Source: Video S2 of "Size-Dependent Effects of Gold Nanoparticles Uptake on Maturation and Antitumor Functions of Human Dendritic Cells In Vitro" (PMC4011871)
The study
The authors grow immature dendritic cells from human blood monocytes, expose them to spherical gold nanoparticles of 10 nm (GNP10) or 50 nm (GNP50), and test uptake, maturation, calcium signalling and the ability to stimulate T cells.

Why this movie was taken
It is part of a set on short-term calcium imaging, with a matching movie of cells without particles and one with GNP50. Live immature dendritic cells on poly-L-lysine-coated cover-slips are loaded with the calcium dye Fluo-3 (brighter when calcium rises) and filmed 10 minutes after adding GNP10 (10 µg/ml); no LPS is mentioned. Single panel, in false colour: the bar at left runs from dark blue/purple (low) through red and orange to yellow/white (high). The particles' scattered light could be recorded in a separate channel; whether it is included here is not stated. The printed clock runs from 0 to about 304 s over 290 frames, about 1 s apart. Scale bar 25 µm.

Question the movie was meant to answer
What does the calcium signal do in individual cells over about 5 min, shortly after GNP10 is added?

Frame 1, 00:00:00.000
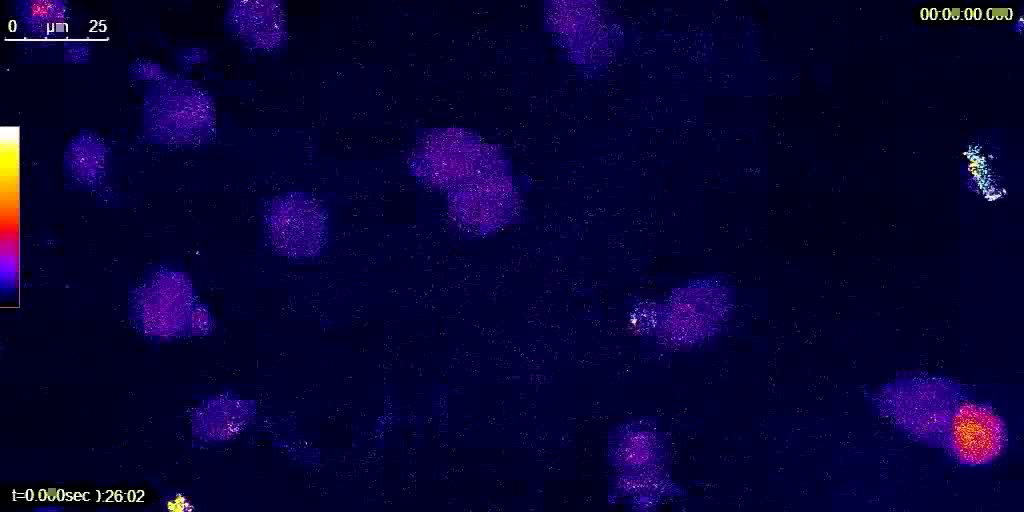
These are immature dendritic cells, the sentinels that sample their surroundings by endocytosis and, after a danger signal, mature to activate T cells. Such cells are known to hold cytosolic calcium near 100 nM by pumping it into the endoplasmic reticulum and out across the plasma membrane. Receptor signalling through IP3 can release the stores, and their emptying opens store-operated entry channels; pump and channel activity together can shape spikes or oscillations. Fluo-3 reports that cytosolic calcium, and the experiment asks whether contact with or uptake of GNP10, ten minutes in, disturbs it.

Most cells now sit at the low end of the Fluo-3 scale with a fairly even signal, consistent with resting calcium. They are rounded, about 15 µm across, and show few obvious dendrites, as expected for cells recently settled on poly-L-lysine, and several touch in pairs. One cell is far brighter than the dim neighbour it abuts, so its calcium is probably high, caught in a transient or held up by stress or membrane damage. Fluo-3 is not ratiometric, so heavier dye loading could also explain it; only its time course can tell. The intense granular clumps, mostly away from cell bodies, may be scattering particle aggregates or debris, and I would not read them as calcium.

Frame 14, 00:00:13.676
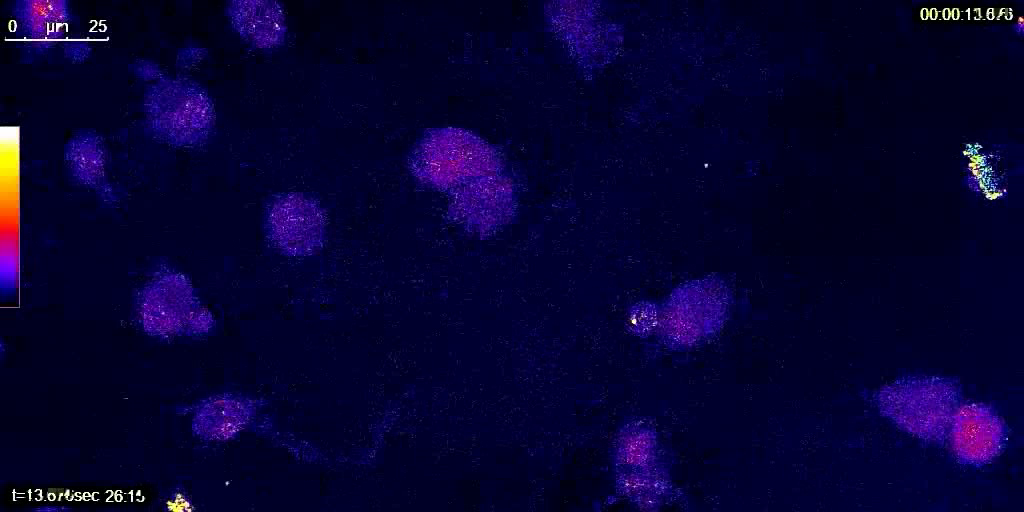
The brightest cell is bringing its calcium down: its Fluo-3 signal falls steadily over these 14 s while its abutting neighbour stays at baseline. Heavier dye loading alone would not produce that fall, and bleaching should also have dimmed the other cells, so the first frame probably caught the falling phase of a transient. SERCA pumps refilling the endoplasmic reticulum and plasma-membrane pumps would clear calcium over seconds like this. Dye leaking from a damaged membrane remains possible until the cell settles at a baseline or fires again.

In the central touching pair, the upper cell rises gently while its partner does not, so the calcium signal is not obviously shared across their contact. A small lobe beside one cell at the left nearly doubles its signal at about 6 s and subsides by 13 s, while the larger body eases slightly downward, suggesting a local transient in a bleb or separate small cell. A partly framed cell in the upper left corner also brightens from about 10 s. These changes start at different times, so there is no synchronous response, and nothing yet ties them to GNP10.

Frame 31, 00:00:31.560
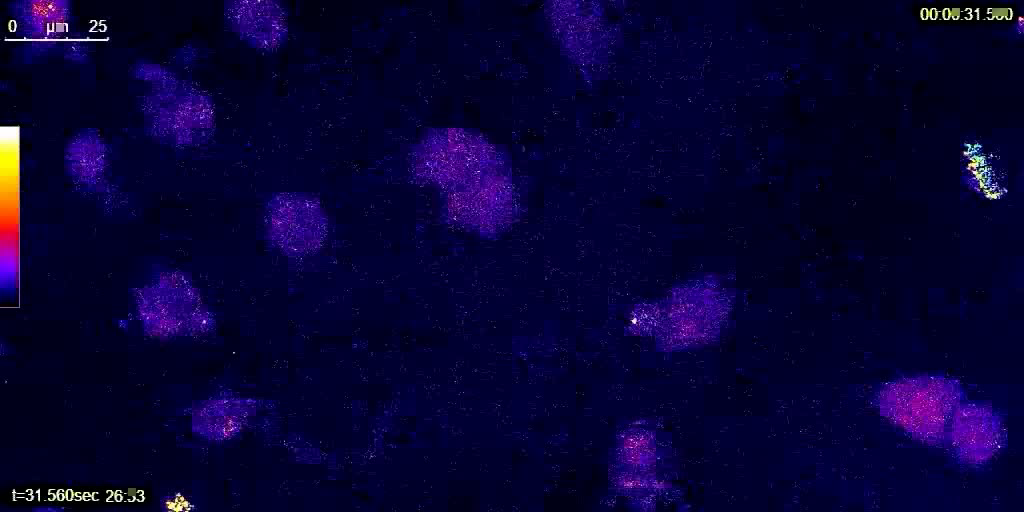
The larger cell of the right-hand touching pair now fires its own calcium transient. Its Fluo-3 signal starts climbing at about 17-20 s, peaks near 25 s across most of the cell body, and is already falling at 31 s, though still above rest. A rise over several seconds followed by prompt decline fits store release, perhaps topped up by calcium entry, with pumps then taking over; the movie cannot separate these sources.

Its smaller partner has meanwhile settled near the level of the resting cells and keeps its dye, which favours a completed transient over membrane leakage. The smaller cell was already falling at the first frame, so the two peaked at least 25 s apart and rapid spread through their contact is unlikely. A slower cue such as released ATP, or independent firing, remains possible.

In the central pair, the upper cell's mild elevation peaks near 17 s and subsides toward its partner's level. Most others stay quiet, so activity is brief and asynchronous, and spontaneous firing could explain it as well as GNP10 could.

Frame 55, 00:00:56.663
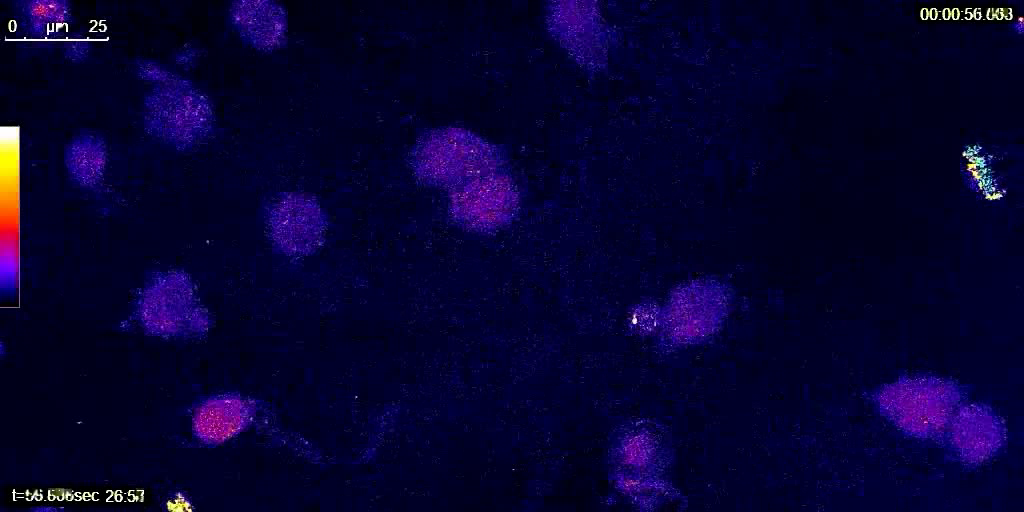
The tailed cell at the lower left switches abruptly into a calcium transient. Its Fluo-3 is still near rest at about 52 s but raised across the whole cell body by 57 s, so the rise took no more than about 4 s. Such a quick, cell-wide rise fits regenerative IP3-receptor release from the endoplasmic reticulum, though calcium entry could contribute. Its long, thin process stays dim, but holds too little dye in focus to say whether calcium rose there.

In the central pair, the lower cell fires clearly near 35 s, recovers by about 42 s, then fires again, less strongly, with a peak near 55 s while its upper partner changes little. Two peaks about 20 s apart suggest repetitive firing, as stores refill and release again, and further argue against strong coupling between the pair. A small lobe on a left-hand cell also brightens locally near 38 s and fades over about 10 s.

The large right-hand cell has not simply recovered: its signal falls to about 40 s, rises again weakly to a shoulder near 49 s, and is still a little above rest now. A second small release or calcium entry would explain that. Firing remains unsynchronised, so a GNP10 effect still needs the particle-free comparison.

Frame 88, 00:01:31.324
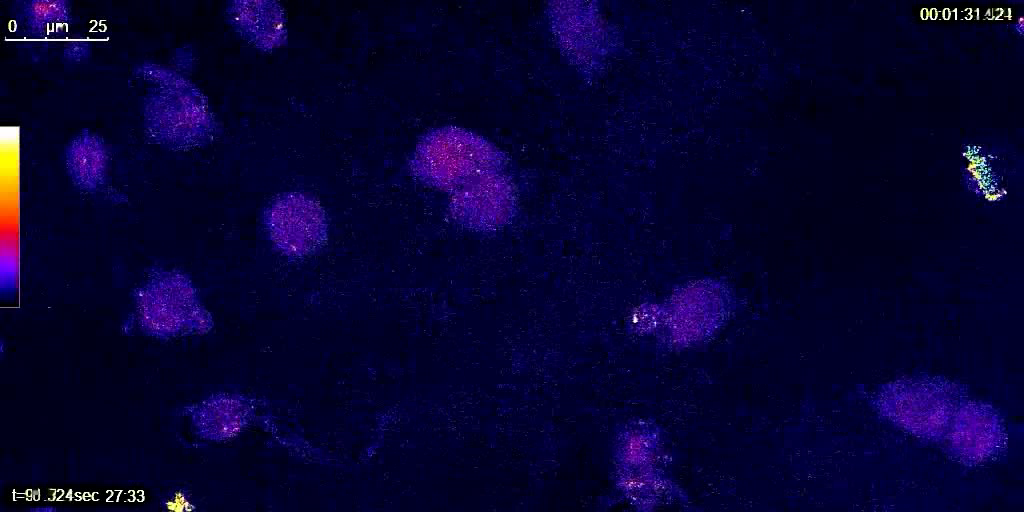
The tailed cell completes its calcium transient. Its Fluo-3 peaks near 61 s, is still raised at 68 s, falls by 74 s and is close to rest by about 80 s. The event lasts about 25 s, with a fast rise, a short high phase and a recovery over roughly 10-15 s. This fits store release, perhaps prolonged by calcium entry, until SERCA and plasma-membrane pumps win. The cell keeps its shape and dye, which argues against membrane rupture.

Small bright spots at this cell's lower edge were there before it fired and stand out again from about 74 s, as the cytosol dims, at much the same brightness. They are therefore unlikely to be part of the cell-wide signal; dye trapped in endosomes or lysosomes, or scattering from particles, would be possible sources, but the movie cannot tell which.

In the central pair, the lower cell fires a third, weaker time near 75 s, about 20 s after its second. It therefore behaves as a repetitive, fading oscillator, perhaps because its stores refill only partly between releases. The upper cell brightens by 91 s, again out of step. The left-hand cell shows a slow, low swell that peaks near 80 s, and the small cell above it a brief weak rise near 88 s.

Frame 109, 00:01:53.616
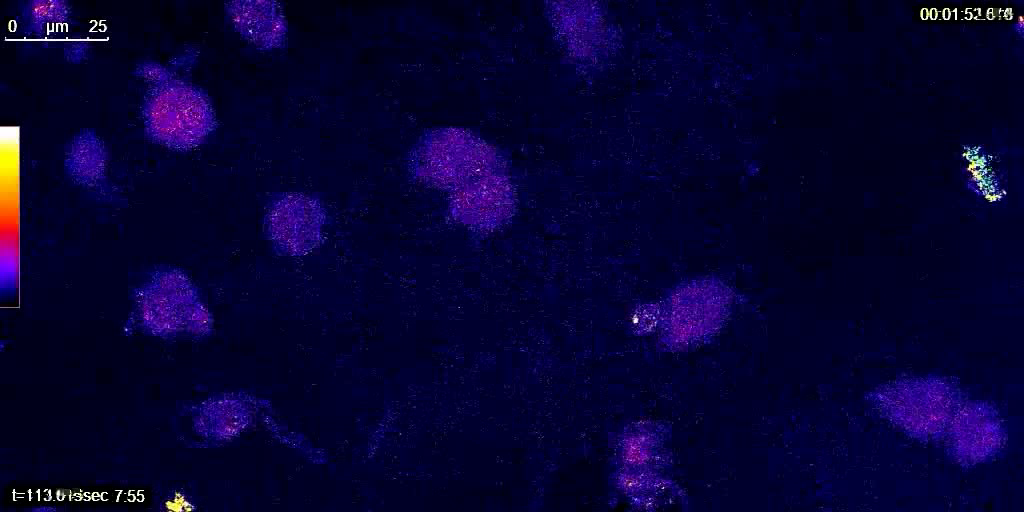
Two separate dendritic cells fire calcium transients in succession. The isolated round cell starts to rise at about 87 s, peaks across the body near 98 s, and is close to rest by 109 s. The lobed cell at the upper left is near rest at 99 s, rises steeply from about 102 s, peaks near 108 s and is falling by 114 s. The first cell touches no visible neighbour, so contact is not needed for firing. A released cue such as ATP could link the two, and the upper cell of the central pair is raised at about the same time as the round cell, peaking near 97 s. The onsets are staggered and other cells stay low, however, so independent store release is at least as likely.

The lobed cell's small upper fold stays in place before and during the rise, and its body outline does not shrink. No clear contraction therefore precedes or follows the calcium release, which gives no sign here that calcium drives, or is driven by, a change of shape.

In the central pair, the upper cell's elevation subsides by about 107-110 s. Firing remains asynchronous, and its cause unresolved.

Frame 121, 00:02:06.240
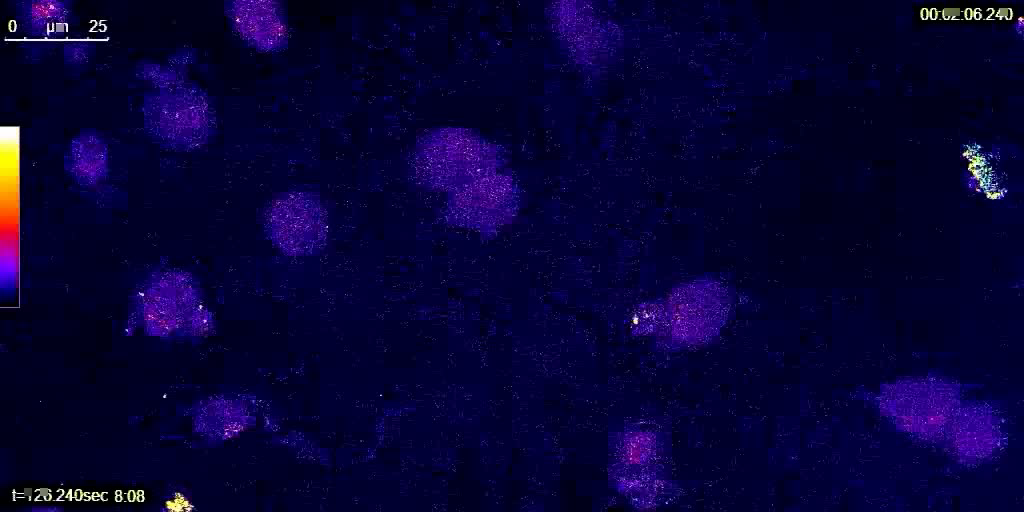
The lobed dendritic cell at the upper left clears its calcium transient while the cell at the top edge, about 30 µm from it, begins one. The lobed cell's Fluo-3 is half recovered by about 115 s and close to rest by 120 s, so the event lasts roughly 20 s. That is somewhat shorter than the tailed cell's, and recovery probably relies on the same machinery, with SERCA and plasma-membrane pumps outpacing release and entry. The retained dye again argues against rupture.

The top-edge cell brightens across its visible body from about 115 s, peaks near 122 s and starts to fall by 126 s. It follows the round cell's peak at 98 s and the lobed cell's at 108 s, so a cue such as ATP passing from cell to cell is possible. A single sequence with unequal delays fits chance just as well, and both touching pairs stay near baseline.

The tailed cell keeps its bright spots at the lower edge while its cytosol stays low. This favours trapped dye or scattering material over a brief local calcium release.

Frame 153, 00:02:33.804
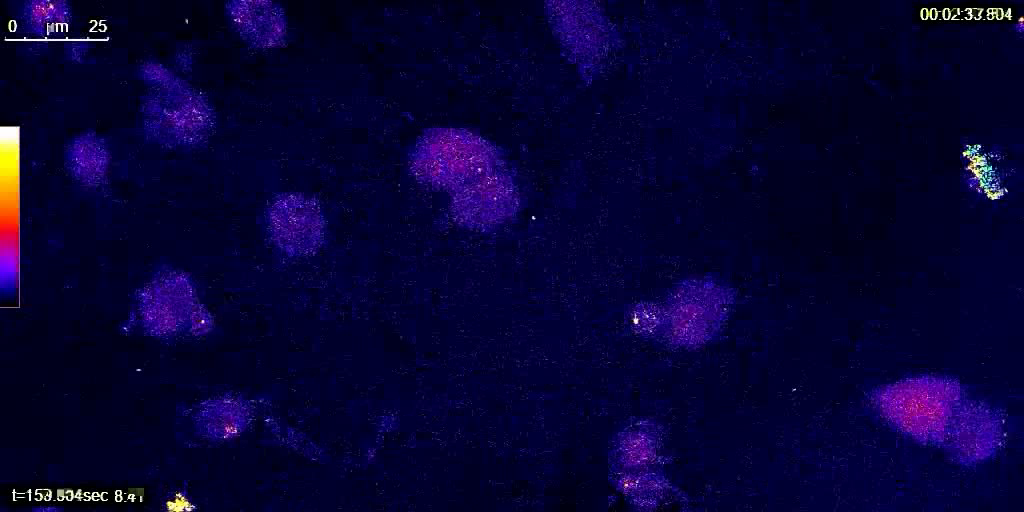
The larger dendritic cell of the right-hand pair starts a second calcium transient. Its Fluo-3 signal is near rest at about 143 s, begins to lift by about 149 s, is clearly raised across the body by 155-158 s and is still high in the current frame, at about 160 s (the blurred clock probably reads 2:39.8). This climb over roughly 10 s resembles its first, some 130 s earlier, so the cell recovered enough to fire again, presumably by refilling its stores. The slow onset could reflect gradual recruitment of IP3 receptors or calcium entry. Two events cannot establish a regular oscillation.

Its smaller partner stays near rest, so a fresh transient there is not needed to trigger the larger cell, and calcium does not visibly cross their contact.

The top-edge cell falls only partly from its peak, rises again to a second peak near 138-140 s and returns to rest by about 154 s, so it can release again within 20 s. The left-hand cell swells slowly to about 135 s and declines. In the central pair, the upper cell rises mildly from about 149 s and stays up while the lower remains lower. Repeated firing is cell-specific and not clearly attributable to GNP10.

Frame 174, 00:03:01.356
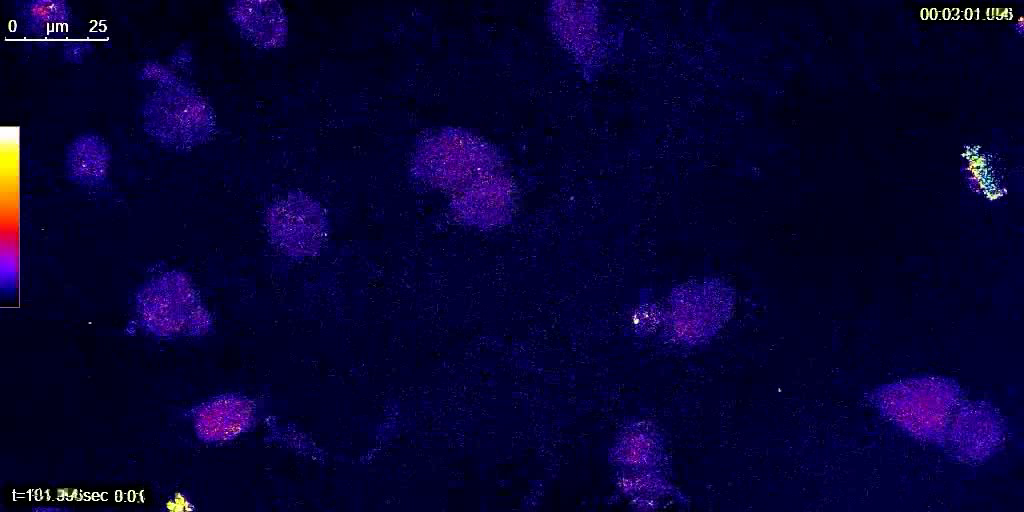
The tailed dendritic cell fires a second calcium transient, showing that it too can reset and fire again. Its Fluo-3 signal is near rest at about 164 s, already lifted by 167 s and clearly raised across the body by 170 s. It peaks near 173 s, stays high through 175-179 s and starts to ease by 182 s. The fast onset and lasting high phase resemble its first event some 110 s earlier, consistent with refilled stores releasing again through IP3 receptors, although entry could contribute. The bright spots at its lower edge become less distinct as the cytosol brightens, as expected if it masks them.

The larger cell of the right-hand pair stays high until about 167 s, then declines gradually, remaining slightly raised at 182 s while its partner stays low. This slower recovery probably reflects continued entry or weaker clearance than in the tailed cell.

The upper central cell builds on its mild elevation to a sharper peak near 171 s, its strongest so far, and is back at rest by about 180 s, while its partner shows only a slight change. The cells keep separate timing, again without evidence specific to GNP10.

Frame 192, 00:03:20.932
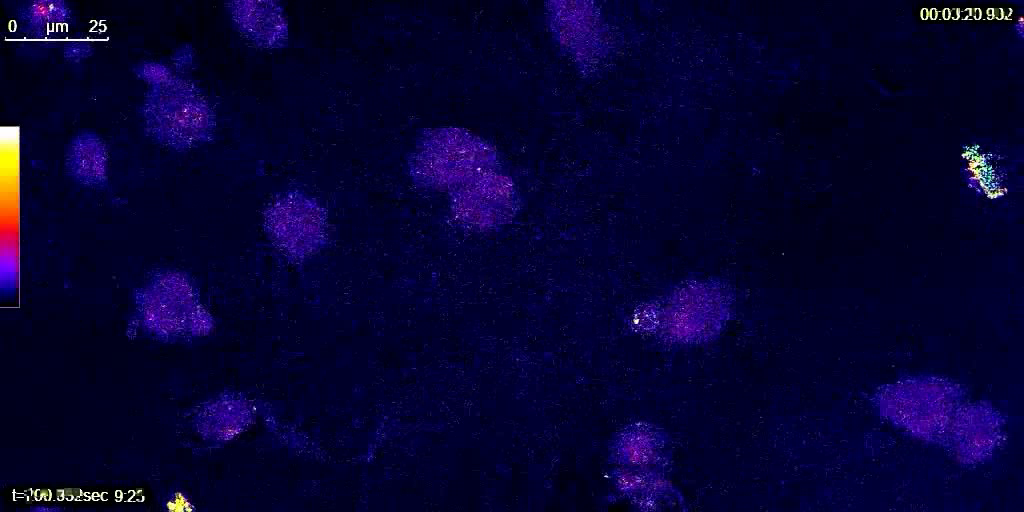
The tailed dendritic cell ends its second calcium transient. Its Fluo-3 signal is still high at 185 s, lower by 188 s and close to rest by about 195 s. From the first lift at 167 s, the event lasts just under 30 s, much like the first, though its peak is lower. The cell therefore probably clears calcium with the same pumps each time, with no sign that the first event impaired recovery. The bright spots at its lower edge stand out again as the cytosol dims, which supports masking during the transient and a source separate from cytosolic calcium.

The larger cell of the right-hand pair sinks to near its partner's level by about 188 s, completing its slower recovery. In the central pair, the lower cell rises mildly around 188-191 s and subsides by 201 s, while the upper changes little, again without shared timing. The other cells stay near rest, so the field returns to a quiet baseline with no sustained calcium overload visible, some 13 min after GNP10 was added.

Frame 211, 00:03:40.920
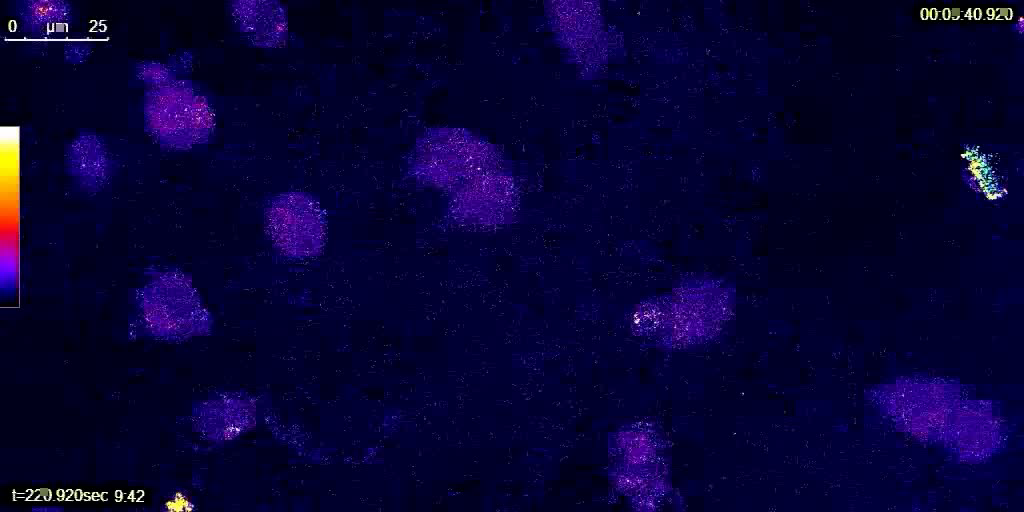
The lobed dendritic cell at the upper left fires a second calcium transient, joining the other cells that have reset and fired again. Its Fluo-3 signal is near rest at about 209 s, raised across the body by about 214 s, peaks near 217 s and is partly down by 221 s. This event is weaker than its first, about half the rise, perhaps because stores refilled only partly or fewer IP3 receptors opened. The fold at its upper edge stays in place, as it did the first time.

The repeat comes about 110 s after its first event, close to the spacing in the tailed cell and the larger right-hand cell. A slow recovery of stores or receptors might set that pace, but one interval per cell cannot establish a rhythm, and the central cells repeat faster.

In the central pair, the upper cell rises from about 203 s, peaks near 209 s and subsides by about 218 s without its partner following; this is only some 38 s after its previous peak. The isolated round cell begins a slow, small lift from about 214 s. The tailed cell's edge spots persist while its cytosol stays low, again separating them from its transients.

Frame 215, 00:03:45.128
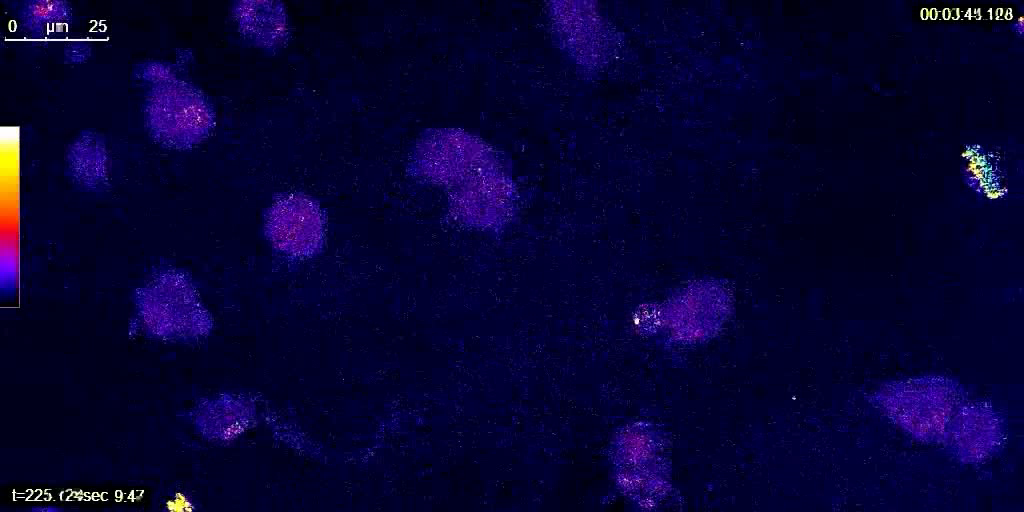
The isolated round dendritic cell, which fired near 98 s, is slowly raising its calcium again. Its Fluo-3 signal began to lift at about 214 s and is modestly raised across the body through 222-225 s, while the central pair beside it changes little. The rise is still small, so it could become a full second transient or remain a weak release in which few IP3 receptors open. If it grows, this will be another cell seen to reset, again roughly two minutes after its first event and without a touching neighbour.

The lobed cell meanwhile brings its weaker second event down, though it is still somewhat above rest at 225 s. A smaller calcium load should take the pumps less time to clear. The round cell's lift began a few seconds after the lobed cell's, whereas the first time the round cell fired first; that reversed order argues against one consistently driving the other.

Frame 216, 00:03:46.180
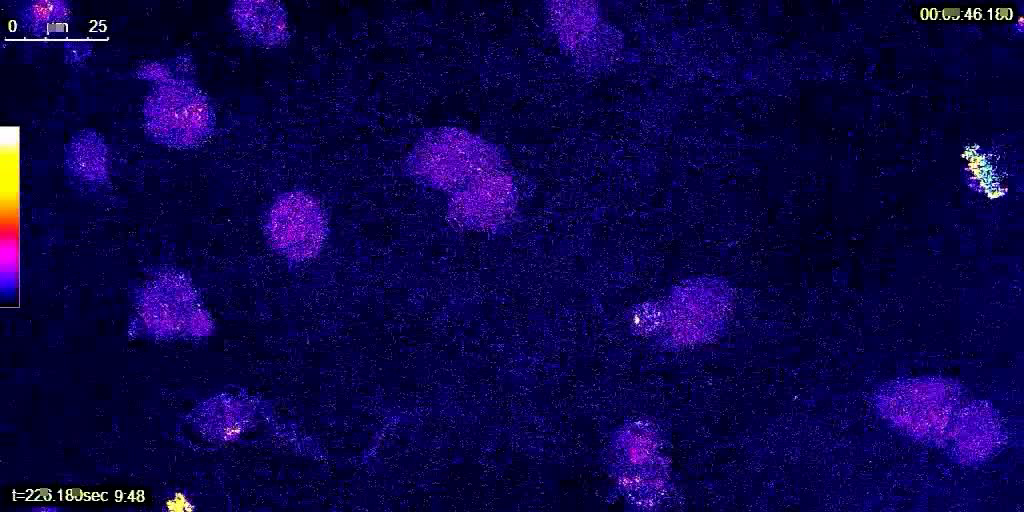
No dendritic cell clearly changes its calcium over this single second. The isolated round cell's Fluo-3 signal has not visibly climbed beyond its modest elevation. A regenerative release, like the tailed cell's, would probably have grown far larger in the 12 s since the lift began at about 214 s. This looks more like a weak release that pumps are containing, though a slow climb like that of the larger right-hand cell is still possible.

Signal rises across cells, empty background and the intensity scale bar alike, so this is an image refresh and not a synchronous calcium response. The tailed cell's edge spots persist over a resting cytosol, and the lobed cell is still finishing its second event.

